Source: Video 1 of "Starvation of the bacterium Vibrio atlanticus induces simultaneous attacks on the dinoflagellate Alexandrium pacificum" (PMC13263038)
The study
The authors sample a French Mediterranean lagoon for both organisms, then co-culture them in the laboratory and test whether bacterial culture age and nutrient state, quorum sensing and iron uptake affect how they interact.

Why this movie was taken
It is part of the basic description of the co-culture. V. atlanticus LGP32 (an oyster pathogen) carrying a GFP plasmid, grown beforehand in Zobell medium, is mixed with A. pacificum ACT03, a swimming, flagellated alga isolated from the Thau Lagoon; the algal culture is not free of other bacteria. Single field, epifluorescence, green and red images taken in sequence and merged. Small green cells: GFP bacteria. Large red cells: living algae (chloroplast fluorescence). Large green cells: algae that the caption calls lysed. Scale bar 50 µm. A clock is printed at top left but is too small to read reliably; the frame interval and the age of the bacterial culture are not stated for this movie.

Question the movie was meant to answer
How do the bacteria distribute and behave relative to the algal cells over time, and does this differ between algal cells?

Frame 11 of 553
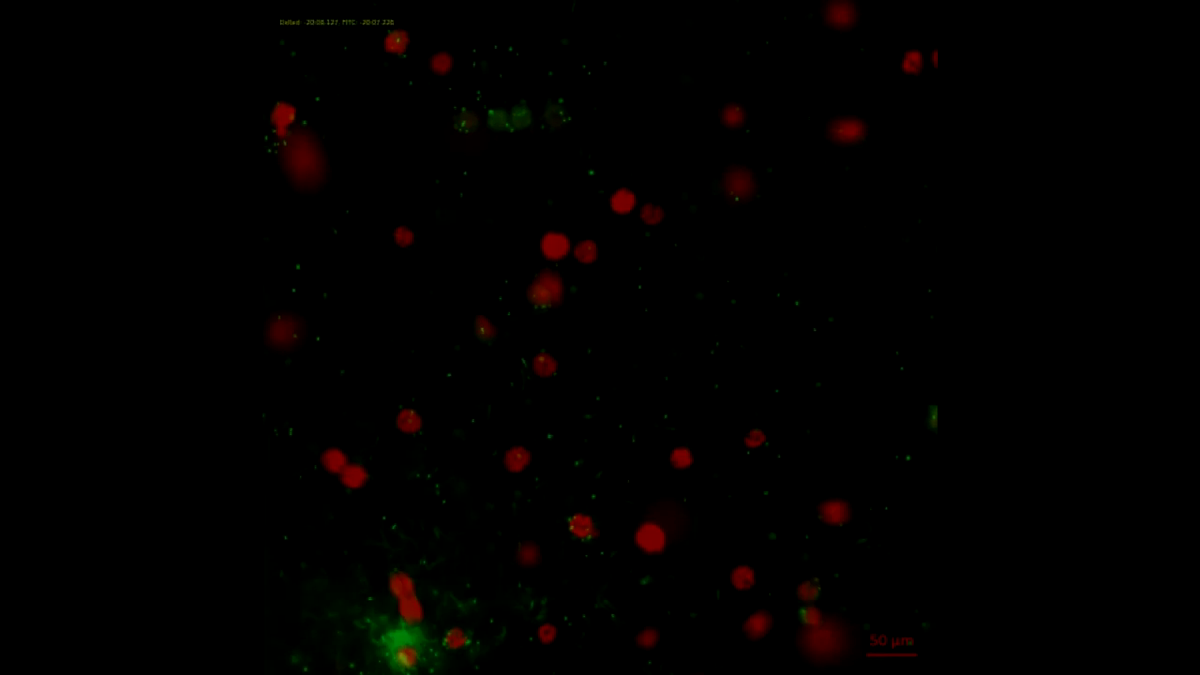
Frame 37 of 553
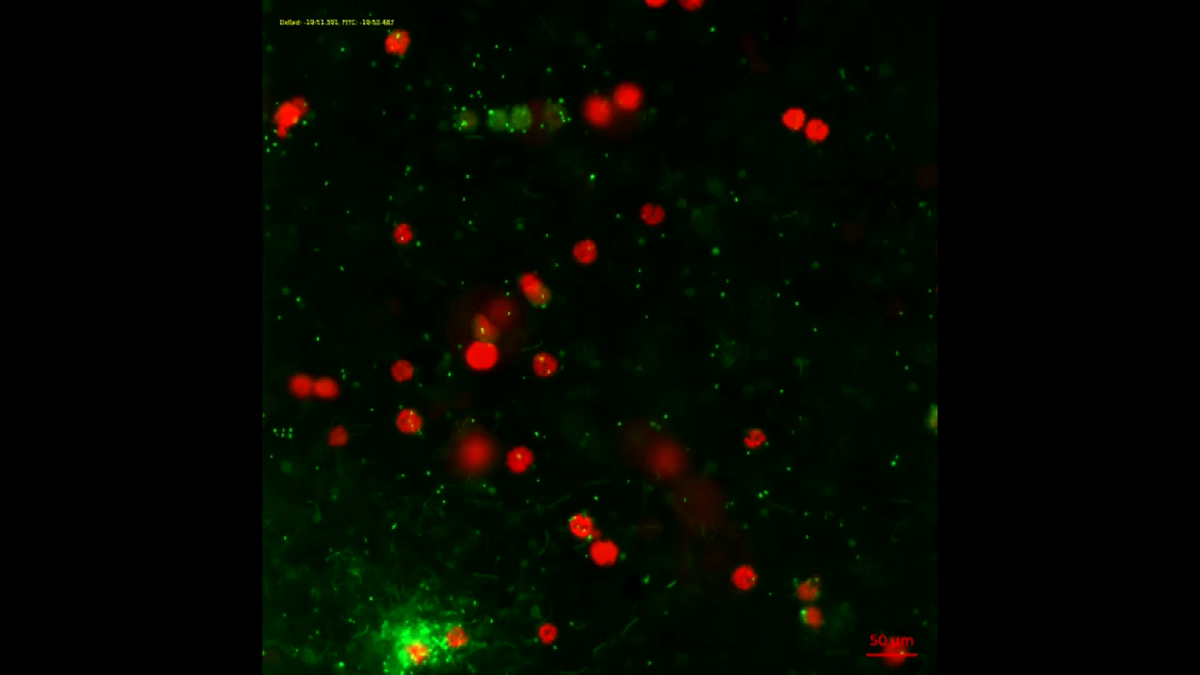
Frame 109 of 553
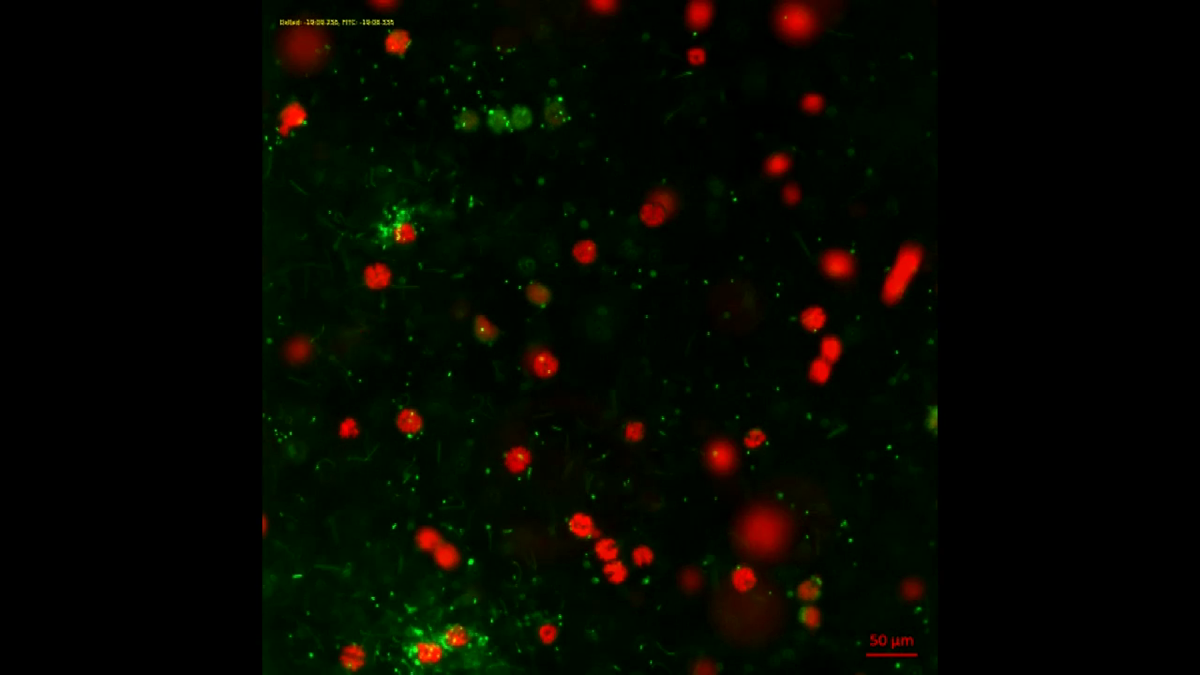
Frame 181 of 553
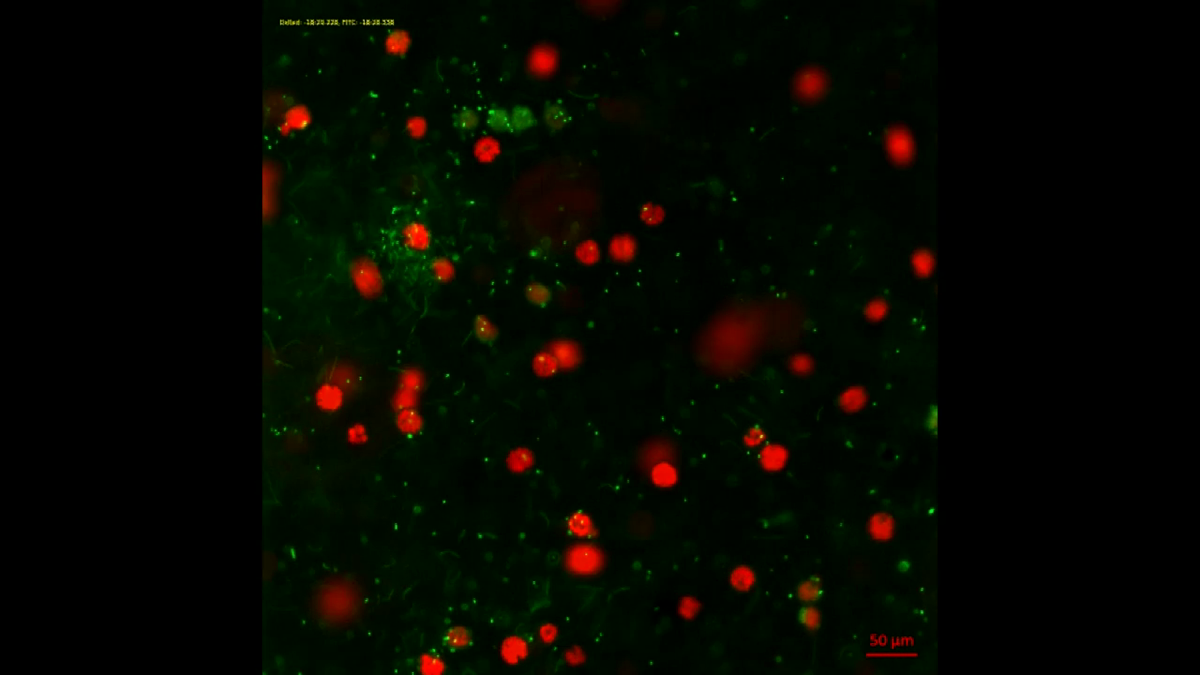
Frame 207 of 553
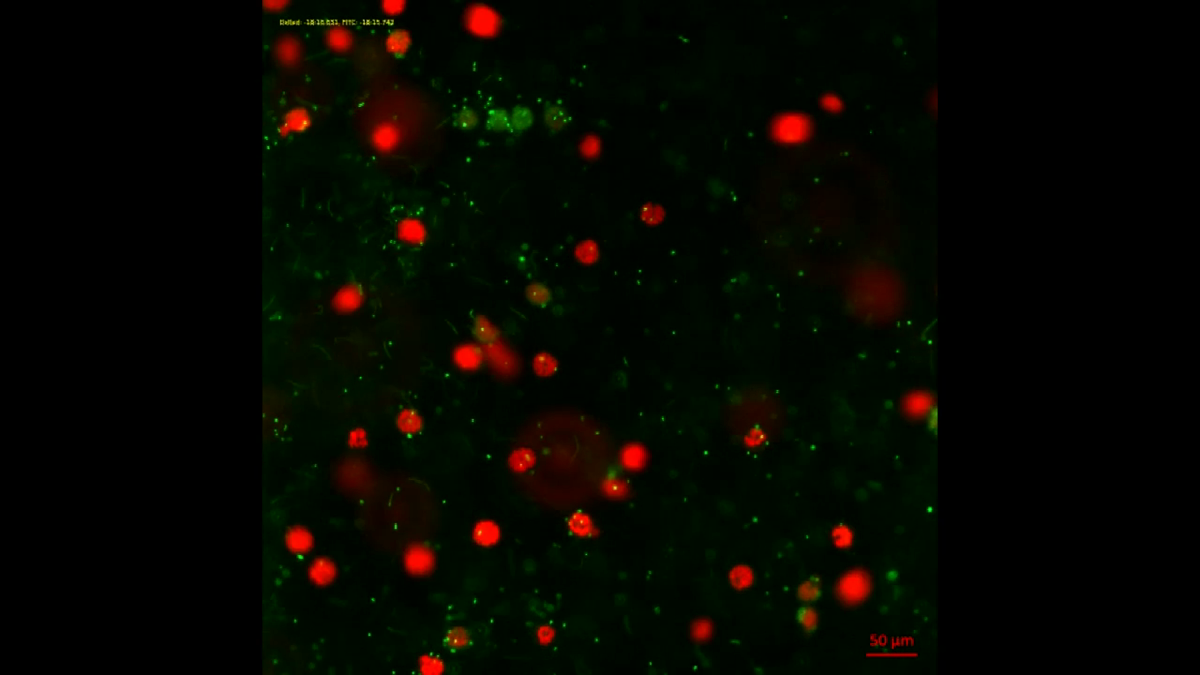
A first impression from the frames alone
The printed clock seems to count down, so the movie may be running backwards. Seen, tentatively because the print is tiny: the label values appear to fall steadily. They read around 17:4x near frame 256, 17:2x near 301, 16:4x near 361, 16:1x near 424, 15:3x near 499 and 15:0x near 541. The second (FITC) time in each label is usually about one second smaller than the first. All the intervals in my notes fit these values as absolute differences, but I never checked their sign. Inference: either the label is a countdown or the stack was exported in reverse. If reversed, every causal order in my notes flips. Wide, bright algae would draw a swarm, then become narrower and dimmer still cells. Surface vibrios would precede the fourth swarm instead of being left behind by it. The 'fading' cells would be gaining chlorophyll signal, which is hard to explain and counts against reversal. My claim that immobility came before swarming and that brightening followed recruitment should be suspended until this is settled.

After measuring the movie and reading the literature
The movie runs forward; its clock is negative
The clock on this bacteria-attack-alga movie seems to count down only because each time has a small minus sign, so the movie very probably runs forward; the same clock suggests that the paper's 'one picture per second' figure was taken at about one picture every 2.1 seconds.

The decisive test, reading the original file, could not be run. What follows rests on the printed clock, the pixels and the paper's figures.

The first reader worried that the clock counts down, so that every order of events might be reversed. The numbers do fall, but all 13 sampled labels have a minus sign. The clock runs from -20:08 to -15:07, so time increases toward a later zero. Video 2, in large print, has the same format, rising from -09:19 to -07:54. With the sign restored, the green exposure follows the red by 0.9 s, matching the listed channel order. Why the zero lies later is not known.

A label could mislead, so I looked for an arrow in the cells. Loss of red chlorophyll light with gain of green light marks non-viable cells in a cyanobacterium. In a census of all 24 still objects, 15 met no swarm. Nine of those lost red and gained green, and none did the opposite; red fell in 11, was flat in 3 and rose in 1. Played backward, the fading cells would regain chlorophyll. Bleaching may contribute, but it points the same way. The swarm-exposed objects do not show this arrow: 5 of 9 gained red. Whether attacked algae brighten or dim cannot be decided from that alone, so I do not use it. Two other tests, fixed bacteria and the number of still cells, showed no arrow.

The paper's figures agree with forward play. Fig 3B1 appears to show the same field turning from red to green over 60 min. Fig 2D, drawn with a forward arrow, shows the fourth swarm of Video 1, recognised by the same passing algae in the same order. Both come from the same authors and could share an export error.

The match gave one by-product. Eight tiles paired by eye with labelled frames fit 2.10 s per tile, and a ninth, left out of the fit, falls at tile 23 as predicted. The paper says one picture per second. The 70 tiles therefore span about 145 s, and this one swarm, roughly tiles 15 to 52, lasted nearer 78 s than 40 s. That bears on the statement of empty envelopes in under 60 s, without changing the order of events.

I conclude that the countdown is a misread minus sign and that reversal is unlikely (about 3%). The first reader's order of events need not be suspended on this ground. As biology the finding is empty; the time-scale mismatch deserves a short note.

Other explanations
1. Stack exported in reverse (about 3%). For: unsigned numbers fall; after swarms red rises, which taken alone could be a fall played backward. Against: minus signs; 0 of 15 unswarmed objects gain red while losing green; figure order. 2. A 'time remaining' label on a forward movie (about 1%): same direction of play. 3. The mark is a separator dash: it follows a colon and precedes both times; it is plain as a minus sign in Video 2. 4. Photobleaching rather than death explains the red loss: still gives forward time. Against it as the sole cause: 3 of 15 are flat, green rises in 10 of 15, and an unattacked Video 2 cell stays near 140 (one cell).

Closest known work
Nearest opened: PMC13263038 (source), same recording; it gives the forward order but does not explain the clock, and states 1 s spacing where the labels give about 2.1 s. PMC3247844 (opened, passages): non-viable Synechocystis lose red chlorophyll fluorescence and show green autofluorescence; same direction of change, but a cyanobacterium. PMC10113813 (opening only): how people judge reversed video clips; not about microscope clocks. PMC1855647 (green autofluorescence in dinoflagellates) could not be opened. What is left as new is only the reading of the clock and the time-scale mismatch.

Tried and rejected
Static bacteria as a bleaching arrow (peaks 41, 57, 57, 42, 39) and a fixed rod in Video 2 (flat): no arrow. Number of still red objects by thirds (24, 23, 23): no arrow. Global green (about 13 to 15): confounded by swarms. Red rise after swarming: direction unknown, not used. Hand-picked cell traces: replaced by the full census. Green-to-red lag of swimmers: not run, because it tests label order, not direction. Fig 2D could not be loaded for computed matching.

